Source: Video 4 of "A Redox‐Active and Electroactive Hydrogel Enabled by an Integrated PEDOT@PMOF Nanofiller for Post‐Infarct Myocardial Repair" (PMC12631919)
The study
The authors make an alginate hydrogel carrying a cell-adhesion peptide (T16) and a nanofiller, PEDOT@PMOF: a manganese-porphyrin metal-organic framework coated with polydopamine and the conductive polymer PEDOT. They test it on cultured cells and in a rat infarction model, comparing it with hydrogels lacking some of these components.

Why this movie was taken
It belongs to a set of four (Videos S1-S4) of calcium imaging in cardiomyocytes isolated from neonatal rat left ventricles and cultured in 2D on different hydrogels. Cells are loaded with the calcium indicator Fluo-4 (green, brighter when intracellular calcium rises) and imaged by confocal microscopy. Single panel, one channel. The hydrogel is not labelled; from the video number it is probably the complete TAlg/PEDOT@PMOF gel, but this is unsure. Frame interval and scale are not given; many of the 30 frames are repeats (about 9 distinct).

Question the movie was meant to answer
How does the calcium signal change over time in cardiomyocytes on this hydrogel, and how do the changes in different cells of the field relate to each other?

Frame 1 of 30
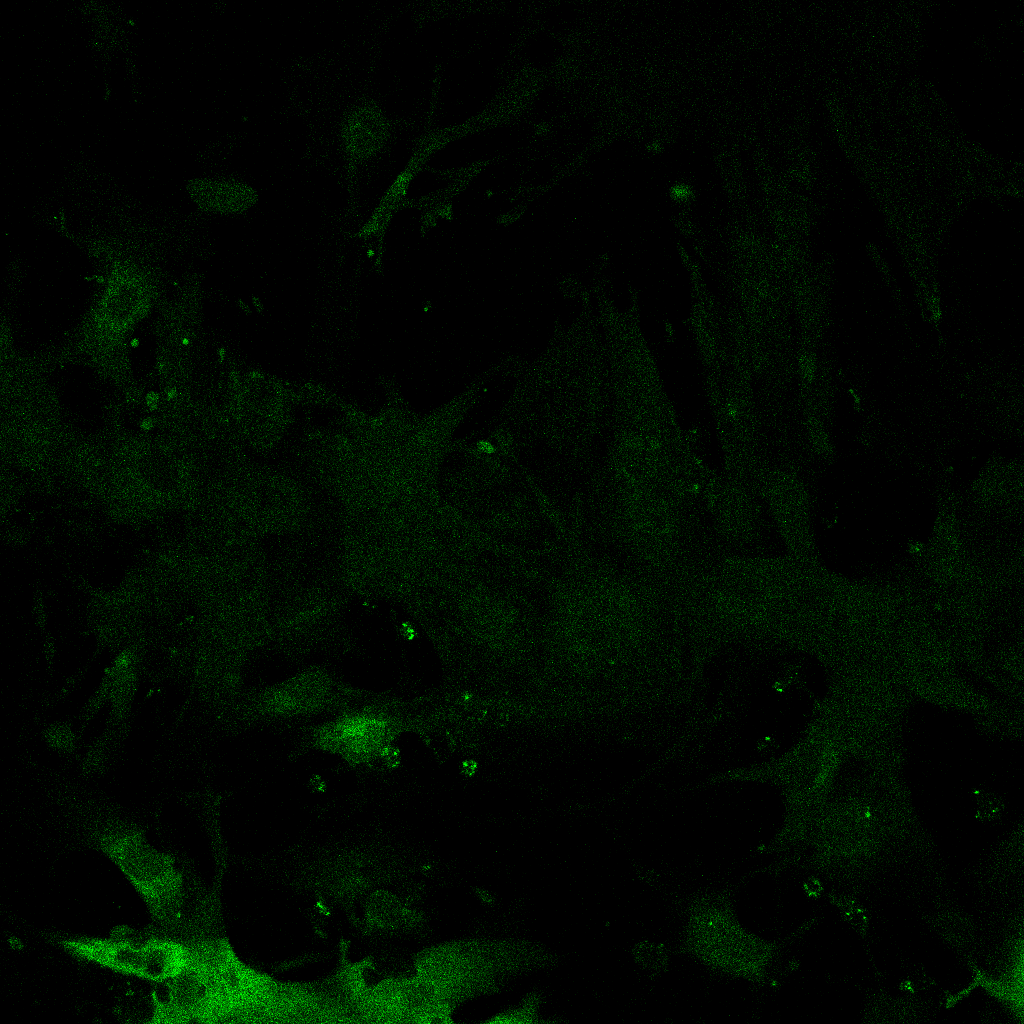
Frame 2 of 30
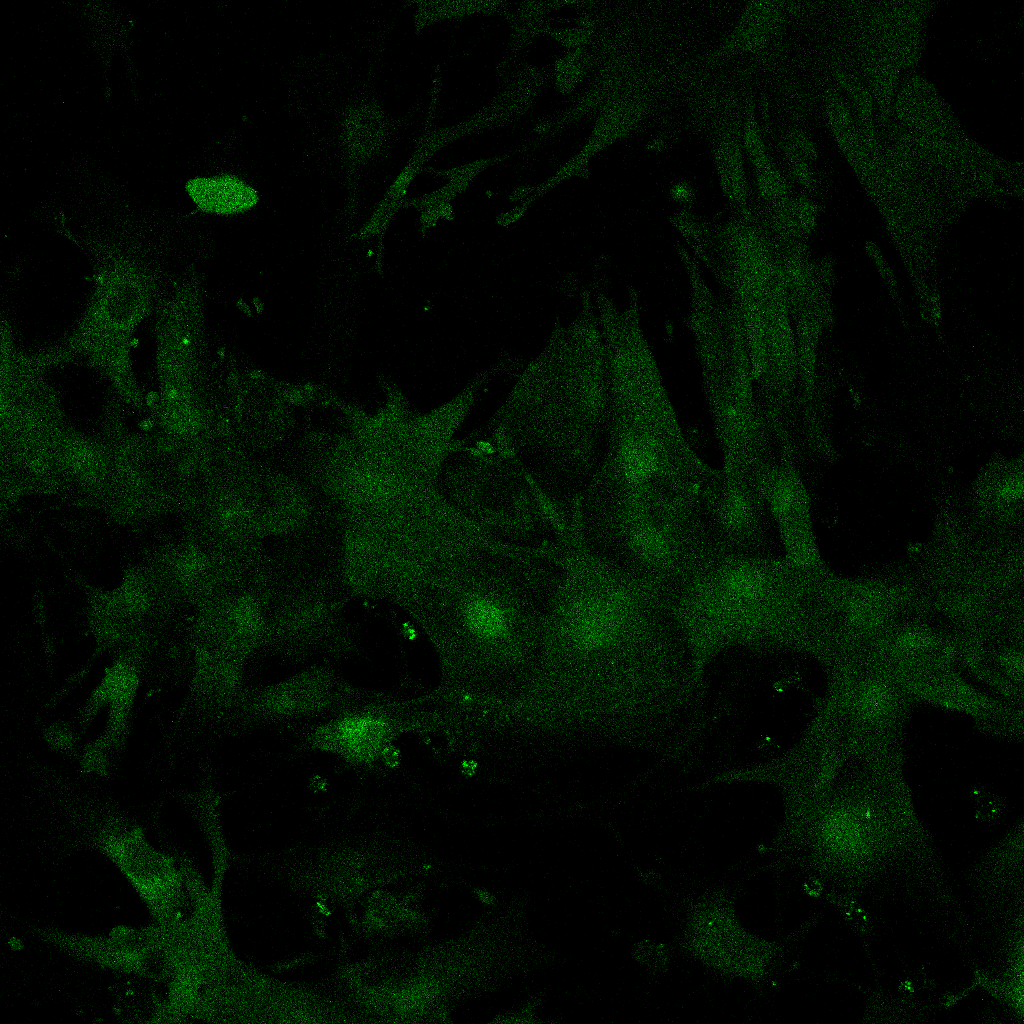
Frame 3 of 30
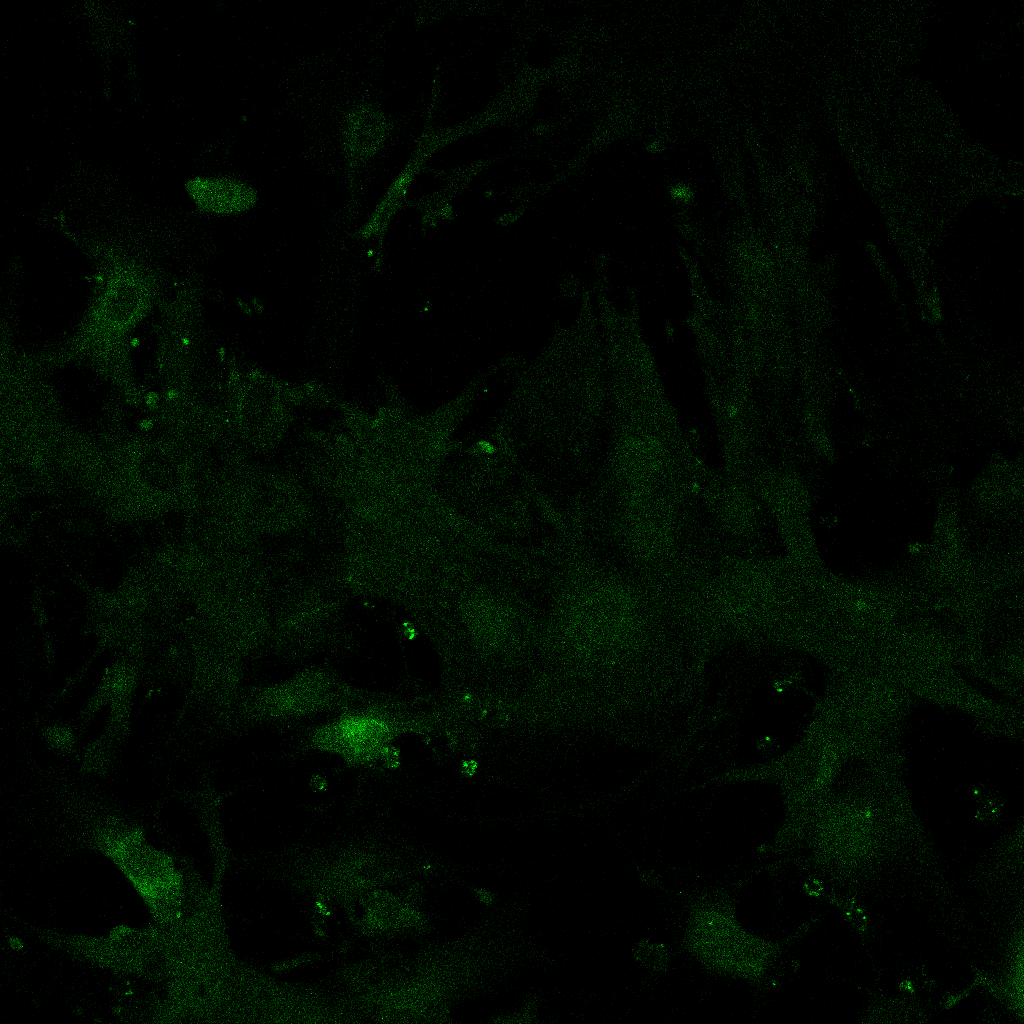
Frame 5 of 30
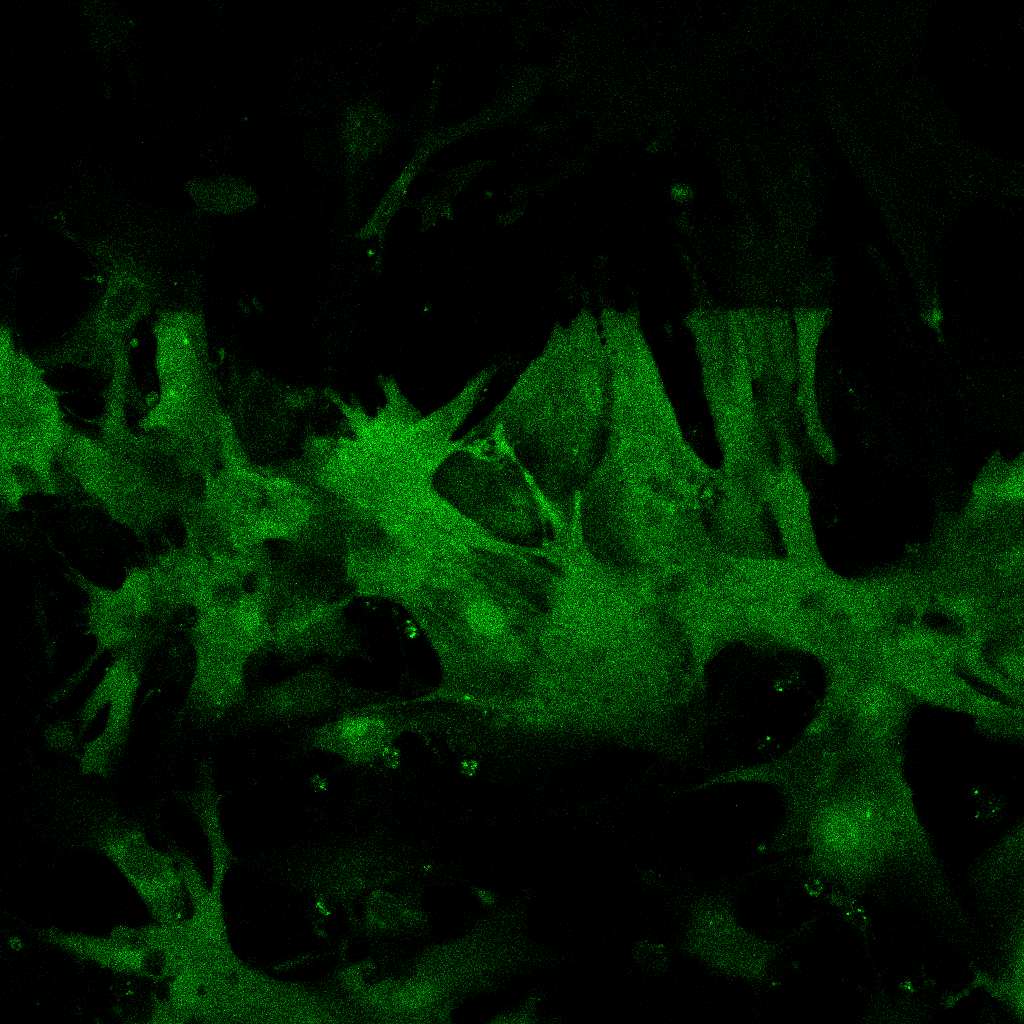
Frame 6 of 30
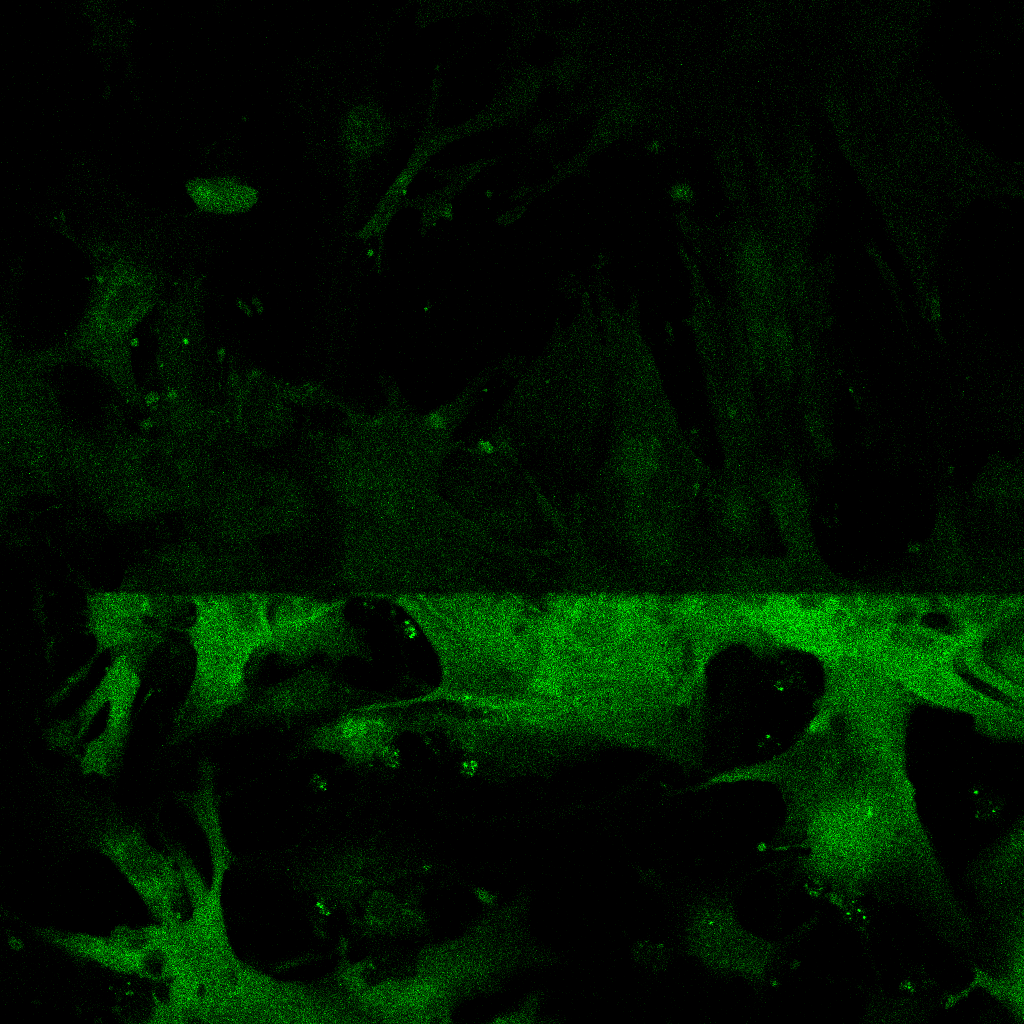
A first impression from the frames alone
Beats come in close pairs separated by long, variable rests. Seen: onsets in frames 5 and 6, then 10 and 12, are about 1.3 to 1.4 scans apart, with about 4.2 scans between the pairs. Notes on all 30 scans list six pairs after one single beat, with rests of 2.6 to 4.2 scans. Steady automaticity or fixed-rate pacing would not predict this. Inference: each first beat may trigger the second (afterdepolarization or re-entry), two pacemakers may compete, or a regular focus may be partly blocked on its way into the sheet. Partial block predicts rests near whole multiples of the short interval. The shortest and longest rests fit that roughly, but the rest of about 3.4 scans between frames 1 and 5 does not. On a conductive gel meant to steady rhythm, bigeminy-like firing matters.

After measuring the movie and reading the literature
Heart-cell sheet beats in pairs between pauses
In one 30-scan movie, rat heart cells on a conductive gel fired six close pairs of beats about 1.4 scans apart with variable pauses between them; looser pairs also occur on a gel without the conductive filler, so short paired intervals are not unique to the conductive gel, and their cause is untested.

What cannot be tested comes first: these files hold no voltage, no timestamps, no drug and one field per gel, so neither the cause of the pairs nor a gel effect can be shown.

The pairs themselves are real. The 30 frames are all different scans. The calcium rise is so fast that it leaves a flat edge in the image, and the row of that edge dates the beat. Of 13 beats, 12 form six pairs and one, the first, is single. The short intervals are 1.28-1.42 scans, the rests 2.61-4.16, in strict alternation (r = -0.88, p = 0.0013). Because I had first chosen starting onsets by eye, I repeated the search with none; it returned the same 13 beats. One onset, near 29.05, has no visible edge.

The first reader offered several causes. Simple exit block predicts rests at whole multiples of the short interval; three of six are near, three are not. Two free-running pacemakers would not hold so tight a coupling. Re-entry is hard to fit to 1.4 s when second beats reach the visible sheet within a few milliseconds; first beats gave too few strips to compare direction. A triggered second beat fits the constant coupling and remains open at about 25%. Against it, calcium shows no extra rise before the second beat (median difference 0.008 F/F0, n = 14), though a hidden focus could be missed. I favour, at about 50%, an unseen pacemaker that fires short runs and rests.

The other gels both help and limit this. On TAlg there are four pairs 0.95-1.1 scans apart among 11 beats, without significant alternation (p = 0.18). AlgMA also has short intervals, but its fit is poor and its islands disagree; my earlier claim of shared triplets there is withdrawn. TAlg/PMOF shows no pairing. So close pairs do not need the conductive filler; strict alternation was seen only in this field.

The paper's Figure 3h plots this movie once per second: region 1 shows the pairs as double peaks, region 3 merges them. The text calls the transients rhythmic. Figure S16 could not be opened. Runs of beats with pauses are described in neonatal rat monolayers on PDMS (PMC4452796) and in murine cultures (PMC9541716). What is left as new is the strictness of the doublets in one field: a caution about the word rhythmic, more than a discovery.

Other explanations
(1) Second beat triggered by the first (delayed afterdepolarization), about 25%: for, constant 1.39 coupling that does not follow the preceding rest (r = -0.09, n = 6); against, no pre-beat calcium rise, although a rise confined to an unseen focus would be missed. Early afterdepolarization unlikely: calcium is at about 1.2 times baseline by then. (2) Re-entry, about 5%: second beats reach the sheet within a few rows, i.e. a few ms (frames 6, 21, 30; some strips 5-11 rows off), far below 1.4 s. First beats could not be compared: only 2-3 usable strips. (3) Regular focus with exit block, about 8%: rests are 2.44, 3.00, 1.88, 2.73, 2.42, 2.11 times the short interval, so three of six are near whole numbers and three are not; Wenckebach-type block not excluded. (4) Two independent pacemakers, about 5%: they would not hold six intervals within 1.28-1.42. (5) Acquisition artefact, about 2%. (6) Laser or dye stress, about 5%: untested.

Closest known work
Nearest, opened at passages: PMC4452796, neonatal rat monolayers on PDMS and glass: one PDMS 1:20 example has a mean interval of 3.55 +/- 1.44 s and the discussion names 'occasional pauses between bursts of faster beats'. Same: species, cell type, Fluo-4, runs with pauses. Left as new: strict doublets with near-constant coupling, and the conductive gel. PMC9541716, opened at passages: murine cultures with occasional sequences of short intervals and longer pauses, and a shifting origin; no match for 'bigemin' or 'doublet' in it. PMC5797104 (not opened, abstract opening): a 'bursting' regime under a mechanical probe. PMC8191176 (not opened, abstract): modelled triggered activity.

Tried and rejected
Repeated frames: none. Eye-chosen onsets: replaced by detection from nothing, same 13 beats here (a check stopped on an error after the main movie). My first report called AlgMA 'runs of two or three' at 1.16-1.66: detection without starting onsets drops two of those 14 beats (9.8 and 18.1 to about 17.8), and centre and right islands give 8 and 11 beats, so shared triplets are withdrawn. Edge direction of first versus second beats: not measurable. Amplitude: first minus other beats at 0.05-0.25 scans, median -0.14 F/F0 (IQR -0.56 to 0.21, n = 14 row bins): no clear difference. Automatic regions too noisy.

